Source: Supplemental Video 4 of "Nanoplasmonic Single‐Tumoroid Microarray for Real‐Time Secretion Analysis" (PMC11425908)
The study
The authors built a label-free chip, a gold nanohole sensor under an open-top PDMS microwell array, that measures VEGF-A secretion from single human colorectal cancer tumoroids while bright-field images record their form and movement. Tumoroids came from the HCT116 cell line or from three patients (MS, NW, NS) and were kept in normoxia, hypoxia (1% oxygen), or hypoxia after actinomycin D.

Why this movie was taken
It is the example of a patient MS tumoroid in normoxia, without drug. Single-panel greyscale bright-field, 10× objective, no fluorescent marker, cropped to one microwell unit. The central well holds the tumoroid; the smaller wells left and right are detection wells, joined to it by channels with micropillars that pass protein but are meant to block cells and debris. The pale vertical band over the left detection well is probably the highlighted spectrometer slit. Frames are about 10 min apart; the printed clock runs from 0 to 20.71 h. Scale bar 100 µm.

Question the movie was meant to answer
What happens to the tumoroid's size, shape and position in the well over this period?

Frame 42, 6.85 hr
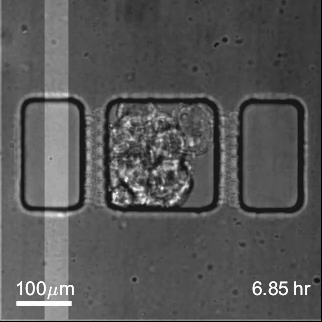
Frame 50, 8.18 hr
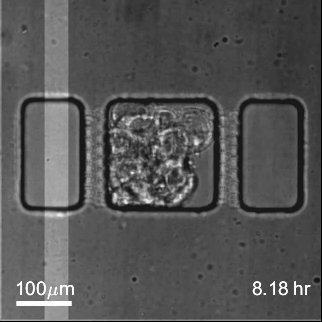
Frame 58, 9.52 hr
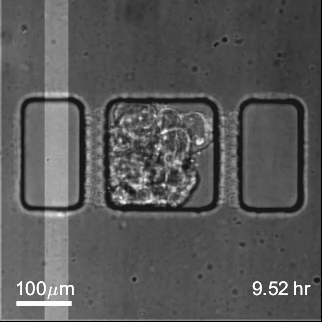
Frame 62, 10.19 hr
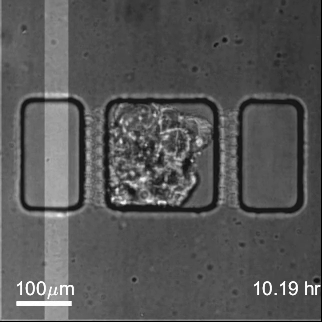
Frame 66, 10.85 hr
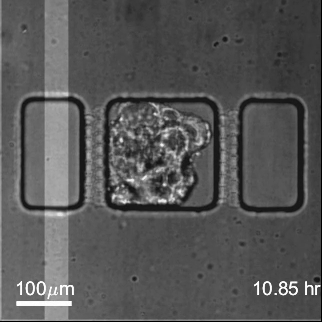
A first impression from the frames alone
Two separate fluid-filled structures reverse from filling to shrinking at the same time. Frames and notes: until about 8.0 h the vesicle holds near 95 µm while the dome is still spreading. Between 8.0 and 8.2 h the vesicle drops to about 85 µm and the dome stops and draws back, and both keep shrinking afterwards. The empty wells look unchanged, which argues against refocus. Two cysts leaking independently within ten minutes would be a coincidence. Inference: they share a hidden lumen, or the tissue responded as a whole through a loss of ion transport, a contraction or a medium change. If VEGF-A collects in the lumens, the sensor might show a step here (speculative).

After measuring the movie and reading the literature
One cyst drops; its neighbour shifts, then shrinks
In one crowded colorectal tumour organoid a fluid-filled cyst suddenly shrinks while the tissue jerks towards it; a second cyst is carried along and keeps widening for about 20 minutes before it shrinks, so the two were not seen to start emptying together.

Three tests the claim needs could not be run: volumes of the two cysts, neighbouring wells, and a lumen dye. What follows is one event in one tumoroid, seen in projection.

The patient tumoroid carries several thin-walled bulges. The reader saw two, a vesicle at the upper right and a dome at the upper left, turn from filling to shrinking at about 8.1 h, and proposed a shared lumen or a whole-tissue response.

The vesicle does drop, from about 93 to 85 µm between frames 49 and 50, read by eye, and its right edges break at frame 49. Its top ridge falls fastest later, from frame 56. The dome's left edge also turns at frames 48-49. The coincidence the reader noticed is therefore in the pixels.

But the dome as a whole was not narrowing. Its width rose from frame 49 to 50 in 5 of 5 adjacent rows and peaked at frames 51-53, with the same right-edge path under three search settings. It shrank afterwards, fastest from about frame 66. Its interior, drifting left for three steps, jumped 1.1 px right in the step when the vesicle dropped. The middle cyst and right lobe jumped the same way by 2.5 and 1.5 px, while the empty well moved 0.1 px. Overall flow in this step was the fourth largest of 124, without contraction. A slight loss of wall sharpness leaves a small focus effect open.

A third cyst went on rising and deflated only from about frame 86; two more lost their clear interior around frames 70-76. This speaks against one whole-tissue switch, though not against a local one.

I infer a mechanical link: in a wedged tumoroid, loss of volume in the vesicle let the tissue move right, carrying the dome. The reverse, tissue squeezing the vesicle, is a serious rival, since the strongest flow lay in the middle cyst, the dome's right edge began to move before the step, and other bursts occur at 11-12 and 86-87. Frames 10 min apart cannot order them.

Of five other movies, none showed a joint reversal, but only one, MS in hypoxia, has a comparable pair, and it looks out of phase. Figure 3c shows several cavities in an MS tumoroid; Figures 5 and 6 do not identify this well. Sudden cyst collapse is known in pancreas-derived organoids (PMC7903752). What remains is one example of a neighbour shifting as a cyst drops. Lumen dye and 3D imaging at one-minute intervals would separate displacement, squeezing and drainage.

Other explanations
1. Tissue movement or a growing middle cyst and right lobe squeezes the vesicle and moves the dome; the vesicle is passive (about 25%). For: similar bursts at 11->12 and 86->87; largest flow in the middle cyst and right lobe. Against: no force measure. Not separable from the best reading at 10 min per frame.
2. Whole-tissue response: ion transport, medium change, contraction (about 7%). For: burst is tissue-wide. Against: radial strain +0.15%, no contraction; 3 other structures have different timing: middle cyst deflates from about frame 86, right lobe and lower cyst lose their clear interior around frames 70-76 (by eye). A local loss in only two cysts is not excluded.
3. Shared lumen with joint drainage (about 5%). For: edges turn together; both do shrink later. Against: dome widens as the vesicle drops (5 of 5 rows); Figure 3c shows an MS tumoroid with several separate-looking cavities in one section, which does not exclude connections out of plane.
4. Focus or stage artefact (about 5%). For: slight fall in wall sharpness. Against: edges keep moving for tens of frames; the empty well moves 0.1 px.
5. Chance coincidence of independent events (about 3%). Not tested statistically; one event.

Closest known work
Nearest: PMC7903752 (opened). Pancreas and cholangiocarcinoma organoids inflate and suddenly collapse (size oscillation), explained by pressure and rupture. Same: cyst inflation then loss. Left as new: only that, in one wedged multi-cyst tumoroid, a neighbour shifts and widens at the moment one cyst drops.
PMC12238380 (opened, keyword passages): lumen number, fusion and pressure in MDCK cysts, pancreatic spheres and epiblasts. Same: several lumens in one tissue. Different: fusion, not displacement.
Openings only, not read: PMC11269295, PMC12807866, PMC5101536, PMC10937908.

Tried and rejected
Texture mask for areas: filled the whole well, unused. Automatic vesicle-top trace stays on a fixed ridge before about frame 56, so diameters at frames 49-50 were read by eye and have no error bar. First crops missed the top of the well. First dome right-edge trace used anchors that allowed for a rightward shift; repeated with neutral corridors, same path. VEGF-A comparison and neighbouring wells: no data.

